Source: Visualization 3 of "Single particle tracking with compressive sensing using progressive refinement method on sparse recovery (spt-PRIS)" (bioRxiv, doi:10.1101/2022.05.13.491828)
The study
The authors combine a compressive-sensing localization method (PRIS) with the tracking software uTrack and test it on simulated movies and on labelled KRAS4b protein on supported lipid bilayers.

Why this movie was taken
It is a computer simulation (set 4), not a biological sample, imitating TIRF imaging of membrane-bound fluorescent particles. It contains 30 single particles (10 each at 0.01, 0.03 and 0.09 µm²/s) and ten pairs held 200 nm apart, which move at 0.01 µm²/s and rotate. The same simulated images (grey) appear in both panels: left, uTrack; right, spt-PRIS. Lines are linked trajectories (magenta, uTrack; green, spt-PRIS). Other markers show fitted positions and true input positions, the latter including ten sub-frame positions; which marker colour is which is not stated. The frame index is printed (10 to 100); the simulated camera rate is 100 Hz. Pixel 160 nm. The related figure gives the scale bar as 16 µm, but the pixel size implies about 1.6 µm.

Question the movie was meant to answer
How do the positions and trajectories from each method compare with the true ones, for single particles and for close pairs?

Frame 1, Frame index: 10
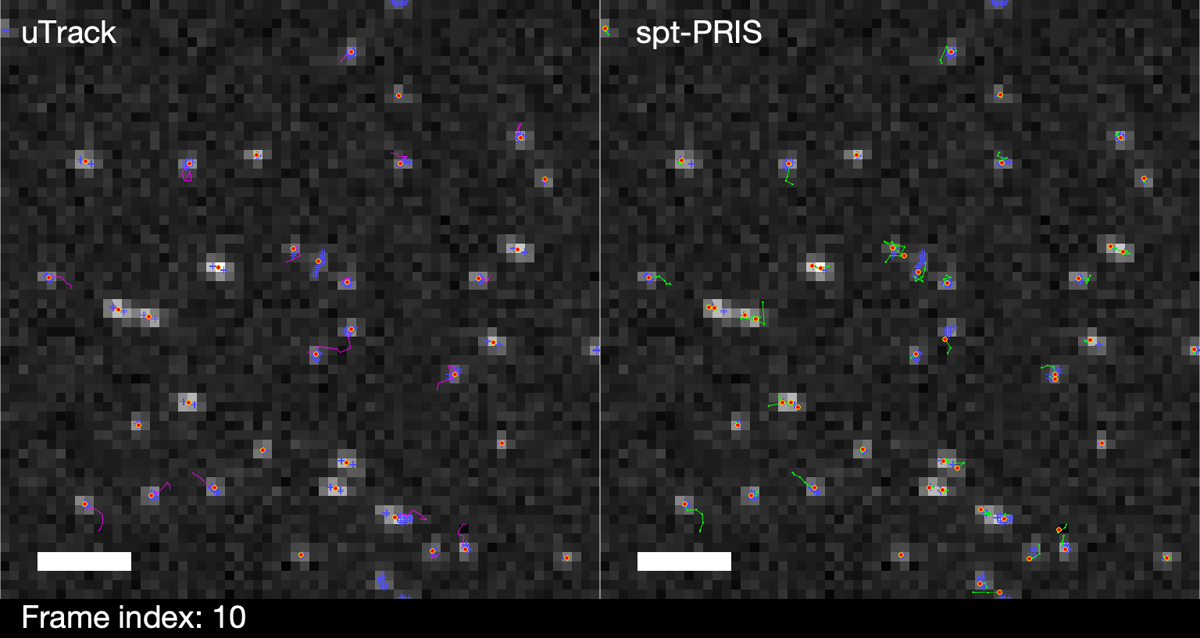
The system is a computational stand-in for membrane-bound proteins such as KRAS4b on a supported bilayer. A real lipid-anchored protein diffuses laterally within the membrane, and slowing or lasting co-movement can report clustering or binding. Here the particles have only assigned mobilities: free singles at three diffusion rates, and tethered pairs that drift slowly and rotate, mimicking dimers. At 200 nm, partners sit just over one pixel apart, so their images merge. The test is whether each method recovers both partners without inventing partners for lone molecules.

The crosses repeat in both panels while the dots differ, so the crosses should be the true sub-frame positions and the dots the fits. On that reading, uTrack collapses every tethered pair into one midpoint, whereas spt-PRIS gives most of them two positions. Slow singles stay compact and are fitted well by both. Mobile singles smear within an exposure: uTrack misses one near the lower edge that spt-PRIS fits, while spt-PRIS gives a central mobile single and one at right two fits each, a false dimer risk.

Short tracks already separate mobile from nearly stationary particles. However, the widest smears span several hundred nanometres, whereas 0.09 µm²/s predicts roughly 60 nm per 10 ms, so I would not infer diffusion rates from these displayed displacements.

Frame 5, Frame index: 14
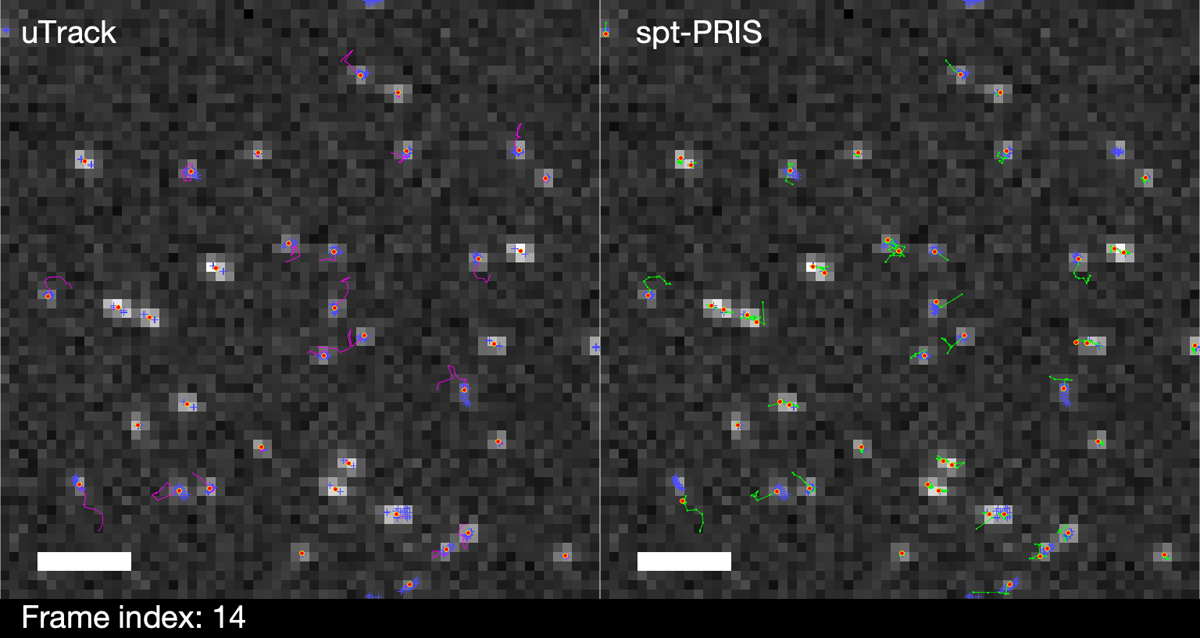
Over 40 ms the assigned mobilities become clearer: fast singles wander along bent, randomly turning paths, while slow singles and tethered pairs stay nearly in place. One central mobile single moves almost 500 nm, against about 120 nm expected at 0.09 µm²/s, so the earlier caution about displayed displacements still holds.

A mobile single also overlaps a tethered pair near the lower edge, its centre within about 0.3 µm of the pair's, so three emitters share one bright spot. Its smeared positions beside the pair's compact ones suggest a chance encounter. uTrack separates it only at index 11, then fits one position and drops the mobile track; spt-PRIS mostly keeps two positions for the three. On a real membrane, proximity alone would likewise not show binding; sustained co-movement would be needed.

uTrack still gives each tethered pair one central position, whereas spt-PRIS now splits the upper-left pair too. However, spt-PRIS loses a mobile single at upper right that uTrack follows, and still gives one central mobile single two fits, a possible false dimer.

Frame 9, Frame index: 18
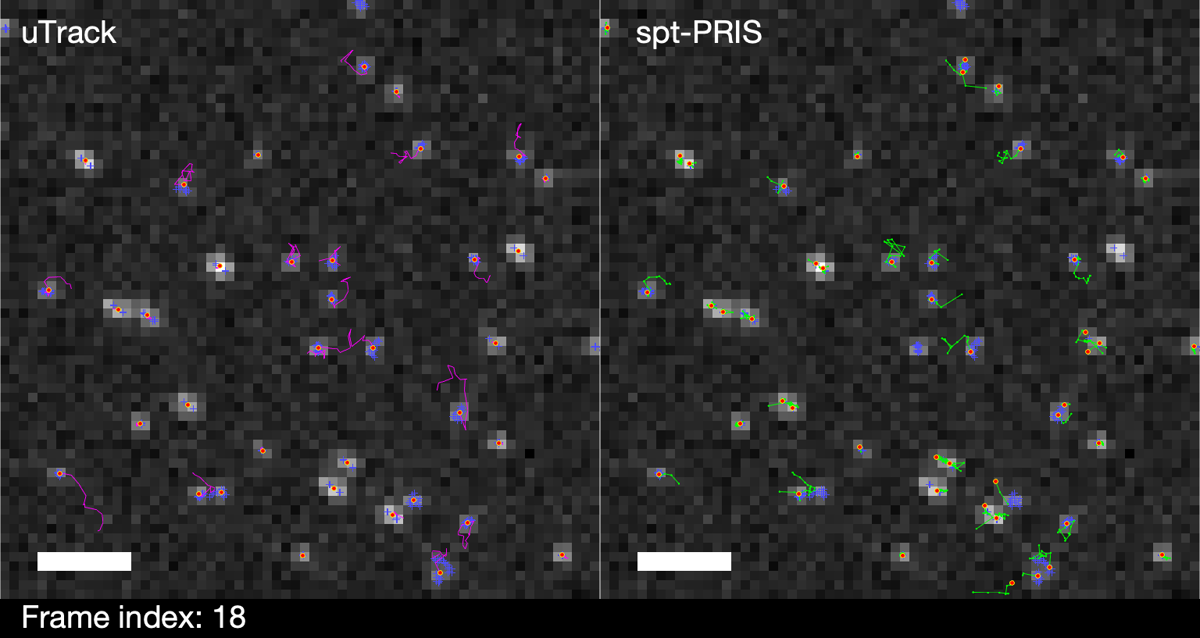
The mobile particles meet and part by chance, as freely diffusing membrane molecules would, while the tethered pairs stay together. Near the lower edge, the mobile single leaves the tethered pair by index 18, about 0.45 µm from its centre and leaving the pair's two compact positions in clear view. Two mobile singles at lower left merge for about 20 ms and separate again, and another two merge near the bottom edge. On a real bilayer, such brief overlaps could be mistaken for dimerization.

uTrack gives each overlapping duo one position at its closest approach and drops one lower-left track, so its identity is lost. spt-PRIS separates the bottom duo but misses one lower-left single, and it puts positions where no particle lies near the exposed pair and the bottom edge.

spt-PRIS also loses both partners of an upper-right pair. The central false dimer reverts to one fit, so it was not persistent, though extra fits appear on other mobile singles.

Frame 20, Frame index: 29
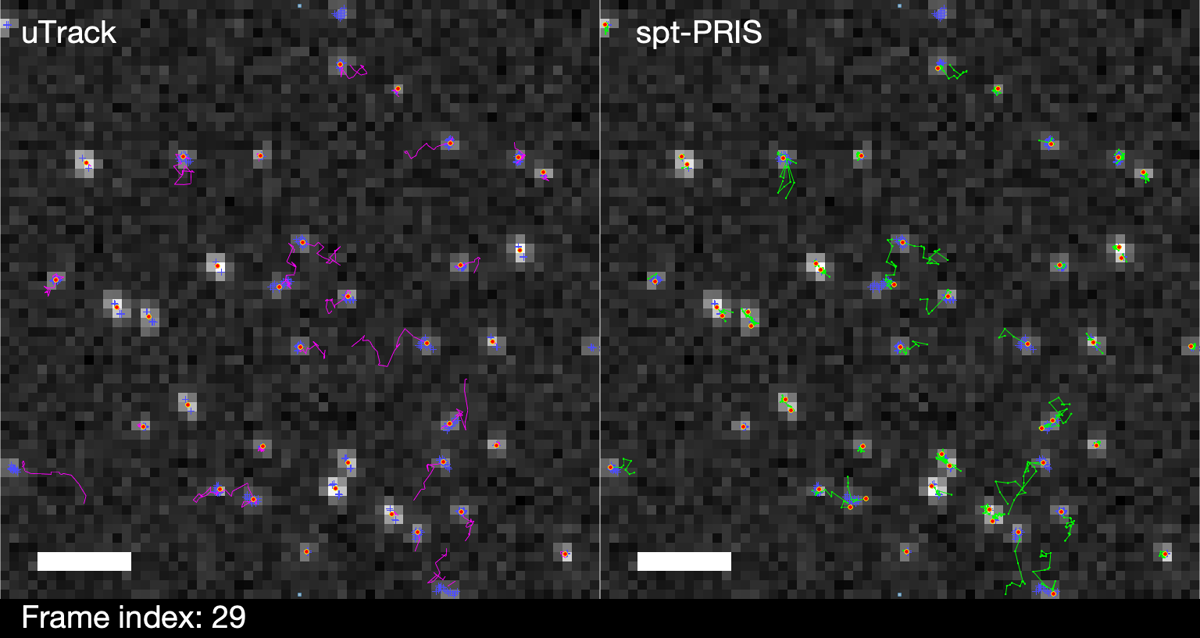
Free diffusion and tethered motion separate further over these 110 ms: fast singles scatter while the pairs hardly drift but turn. All ten pairs rotate the same way by about 25°, from roughly 40° to 65° off horizontal, and stay together. Real dimers would turn randomly and independently, so this shared rotation is probably imposed by the simulation. The single that left the lower pair wanders off, and the bottom-edge duo parts, one member approaching that same pair. The lower-left singles close and reopen their gap, so they too are independent.

uTrack follows one central single along an unbroken path, but mostly holds the bottom duo as one position until they part, then misses the member at the edge. spt-PRIS recovers both upper-right partners, so that loss was temporary, but it gives a lower-left single two fits and draws jumps between the lower pair and the departing single, probably wrong links. On a real bilayer, these could mimic dimers or exaggerate mobility.

The fastest singles move almost 0.9 µm, against about 0.2 µm expected. Slow singles move about as assigned, so one wrong scale or clock would not explain the excess.

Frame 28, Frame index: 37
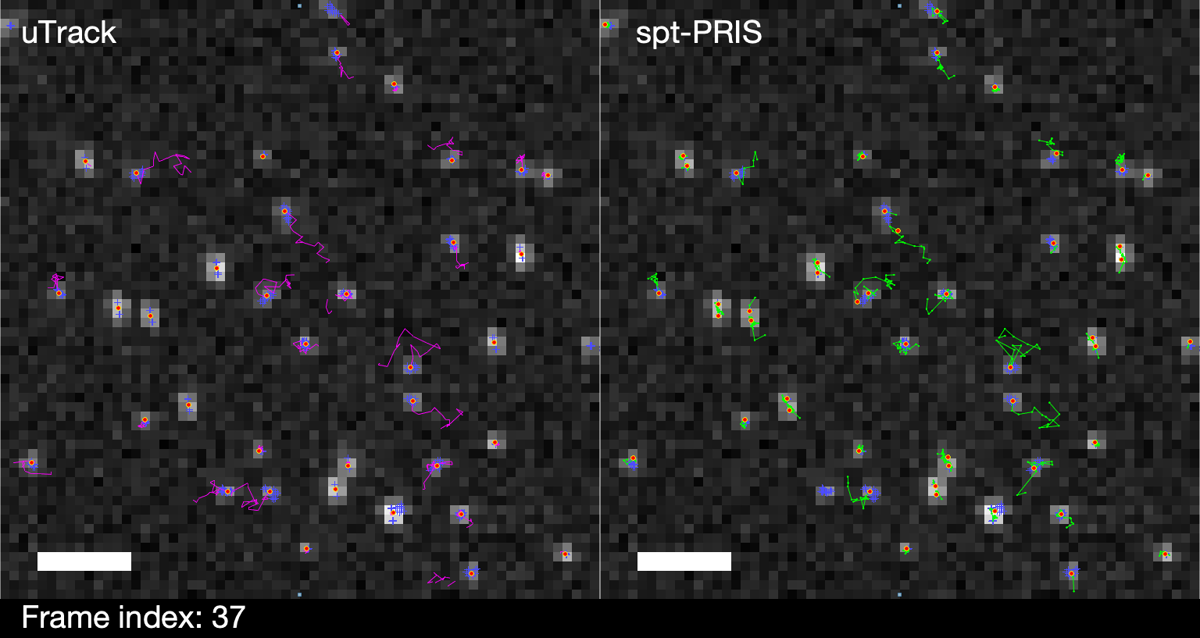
A wandering single now meets a tethered pair by chance, a false trimer in the making. The single that neared the lower pair first moves off toward another mobile single, then turns back and overlaps the pair by index 36, brightening the combined spot. uTrack reduces all three emitters to one position and drops the visitor's track; spt-PRIS fits too tightly packed there for me to count. On a real membrane, only the visitor's residence time could separate binding from collision.

Two fast singles at right converge to roughly 0.6 µm, and both methods keep them distinct. At lower left, uTrack follows both singles, while spt-PRIS loses its double fit but misses one particle. It also doubles two central singles, one with a position back along its path, probably because motion within the exposure stretches their images.

Most tethered pairs barely drift, and spt-PRIS still splits most of them, so its gain for real dimers comes with false dimers among fast monomers.

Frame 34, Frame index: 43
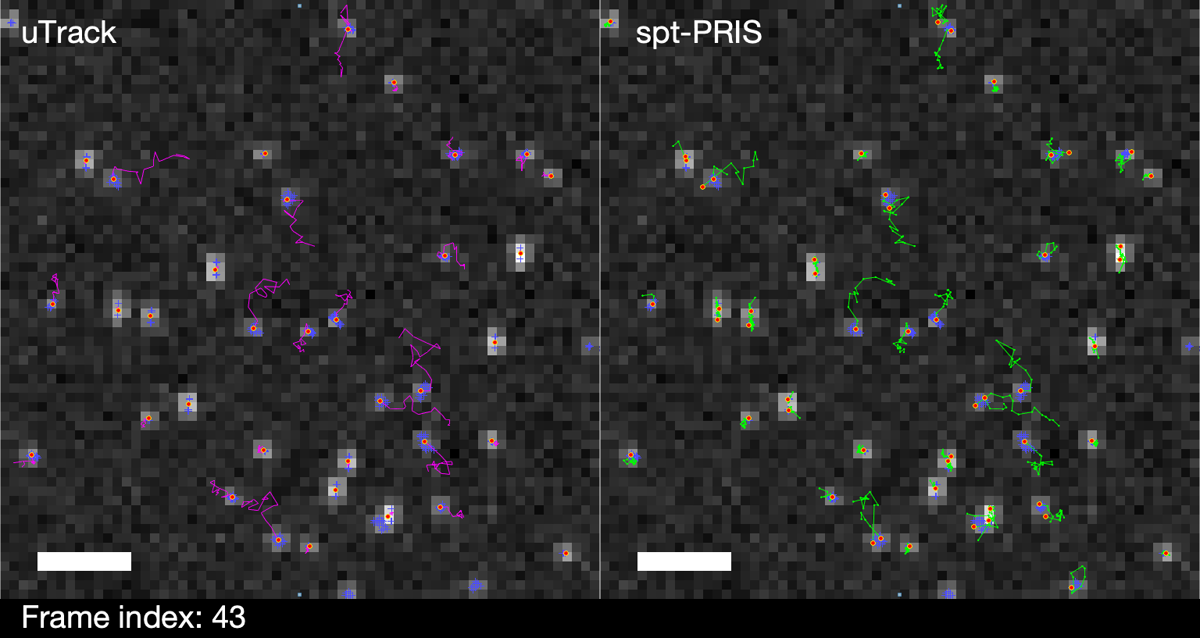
The visitor now behaves like a colliding neighbour, not a bound partner: it leaves the lower pair by index 40, turns back, overlaps it again at 42 and sits beside it at 43. Its departure argues against a stable false trimer. uTrack fits only one position there throughout, even when the visitor is clear of the pair, whereas spt-PRIS ends with about three.

The two fast singles at right stay about 0.55 to 0.75 µm apart while their relative orientation swings from vertical to nearly horizontal. Neither is tethered, so even 60 ms of proximity need not mean binding.

The lower-left singles part, and spt-PRIS recovers the one it missed but doubles the other. It also doubles several other fast singles, although the central single that now moves downward returns to one fit.

One top-edge single disappears as another appears at the bottom edge, probably a periodic boundary; neither method fits the newcomer. Most tethered pairs barely drift.

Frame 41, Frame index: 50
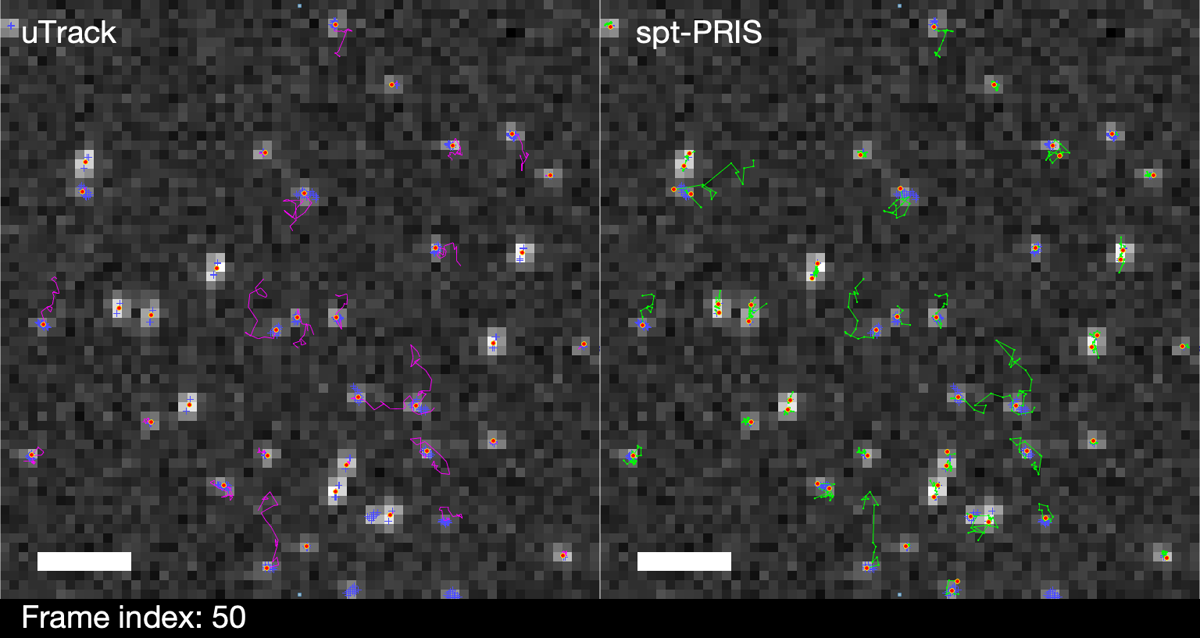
A second free single now meets a tethered pair by chance, at upper left, while the lower visitor's repeated contacts still look like collisions. The upper-left single slides toward its neighbouring pair and from about index 47 stays 0.45 to 0.5 µm from the pair's centre, off one end of its axis, so their images run together into one elongated spot around 48 to 49 although the true positions never overlap. uTrack misses it at 47 and fits it again from 48, but has lost its earlier path; spt-PRIS keeps the path, with improbable jumps, and doubles the particle.

The lower visitor clears its pair from about index 44 to 48, overlaps it at 49 and lies beside it at 50. uTrack resolves it while clear, then reverts to one position, so its earlier failure was not permanent. With no attraction evident, such returns are what random walks in two dimensions produce; on a membrane, recontact alone would not show affinity.

The two fast singles at right part to about 1 µm, confirming their independence, while two central singles approach to roughly 0.4 µm and both methods keep them distinct. The tethered pairs barely drift.

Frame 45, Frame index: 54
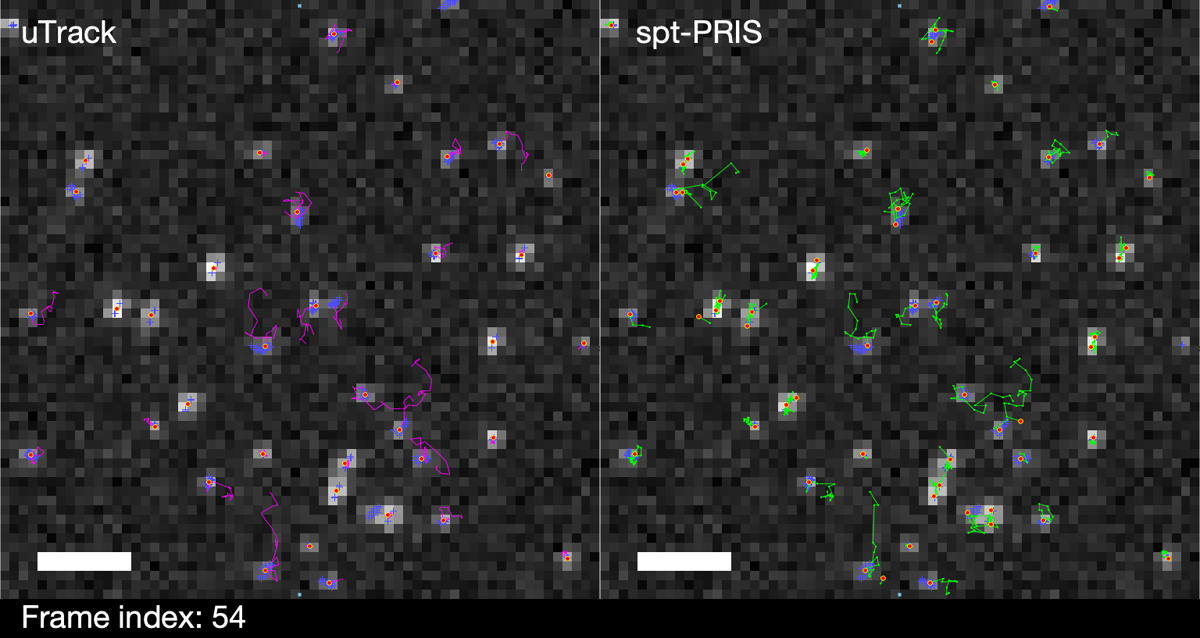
The free singles keep changing neighbours, as independent random walkers should, while the tethered pairs keep theirs. Of the two central singles that came within 0.4 µm, one moves away downward and the other drifts to within 0.4 µm of a third single. uTrack then drops that third particle, whereas spt-PRIS keeps both.

The upper-left visitor overlaps its pair again at 51 and pulls clear by 54, so that contact too looks like a collision. The lower visitor instead stays within about 0.5 µm of its pair for all 40 ms, shifting around one side of it. uTrack never fits it there; spt-PRIS ends with about three positions. On a real membrane, this lingering would be easier to mistake for weak binding.

A single vanishes from the bottom edge as one appears at the top at 51, strengthening the periodic-boundary reading. spt-PRIS fits that arrival while uTrack does not, but spt-PRIS misses a right-edge single and places positions on empty membrane beside a left pair and near a fast single.

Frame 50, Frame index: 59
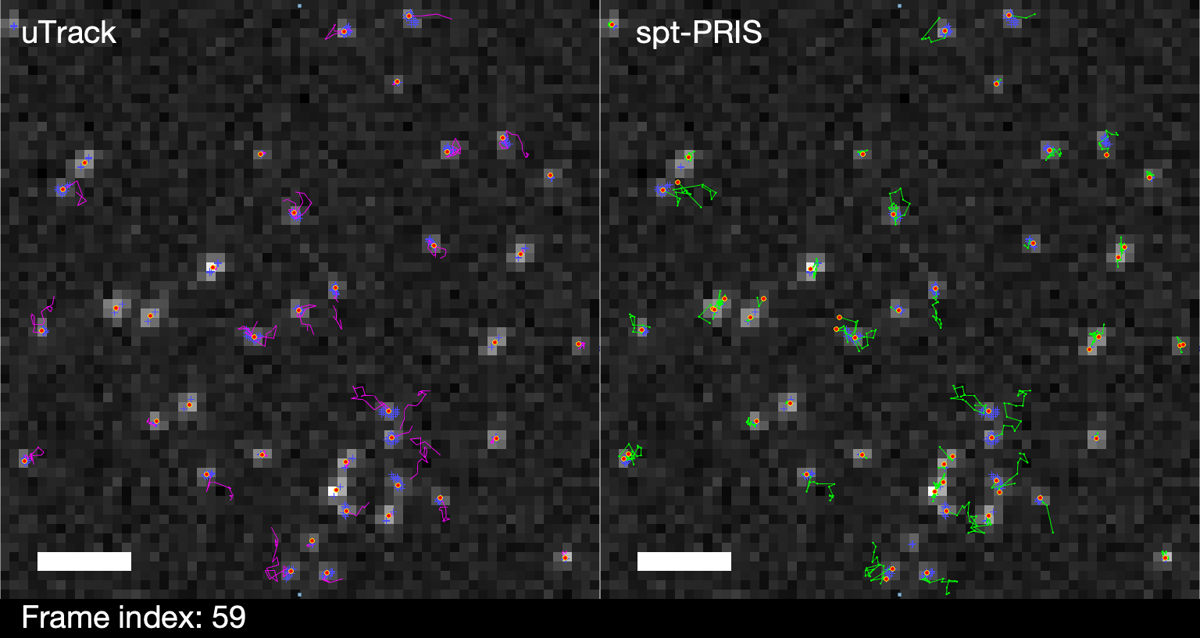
The lower visitor finally leaves its pair, so its long stay looks like lingering diffusion, not binding. It clears the pair at 55, drifts away, and by 59 sits about 0.35 µm from the centre of a different tethered pair. A second mobile single approaches the first pair, to about 0.55 µm, so partners are exchanged by chance. On a real membrane, such serial encounters could inflate apparent association.

The upper-left visitor also touches its pair at 58, about 0.4 µm from its centre, and separates at 59, another collision. Of the central singles, one duo parts to about 0.7 µm while another closes to roughly 0.5 µm.

uTrack now follows the lower visitor once it is clear, and recovers the central single it had dropped, but still collapses every tethered pair. spt-PRIS briefly loses its advantage: it splits only three of the ten pairs at 58 and five at 59, and one pair left of centre falls to one fit at 56, none at 57 and one again afterward. It also misses a slow single near the bottom at 59, doubles the right-edge single and places fits back along a central single's path, so its errors include lost partners as well as false dimers.

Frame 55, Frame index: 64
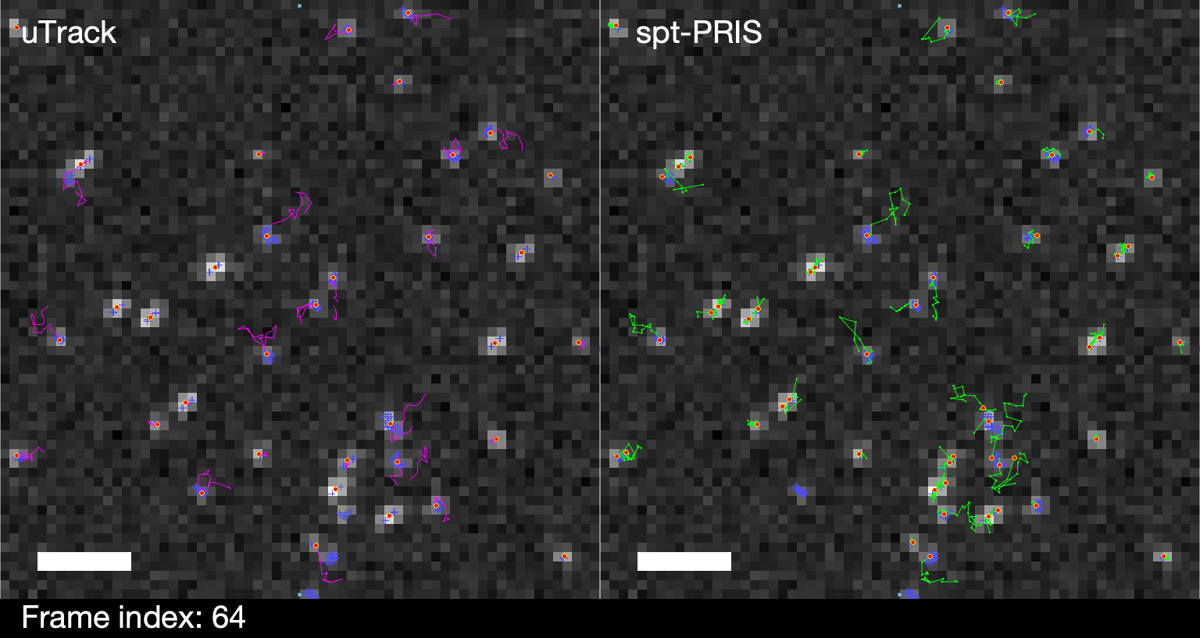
One chance encounter resolves while another lingers. The second mobile single, which had neared the first lower pair, moves off to about 0.9 µm by 64. The former lower visitor instead stays 0.35 to 0.45 µm from the centre of the second tethered pair for all 50 ms. Above them, two free singles converge from about 0.5 µm until their smeared positions nearly touch at 63 to 64, a new false dimer candidate. uTrack reduces them to one position, while spt-PRIS retains at least two.

Two other meetings test the methods similarly. The upper-left visitor overlaps its pair again, and at the bottom a mobile single comes up beside a slow one. uTrack drops both mobile partners, as well as the single lingering beside the second lower pair; spt-PRIS fits all three.

spt-PRIS splits the left-of-centre pairs again, so those losses were temporary, and the right-edge single returns to one fit. Yet it misses a lower-left single that uTrack follows and puts extra positions around the single leaving the first lower pair, where three fits would suggest a cluster that does not exist.

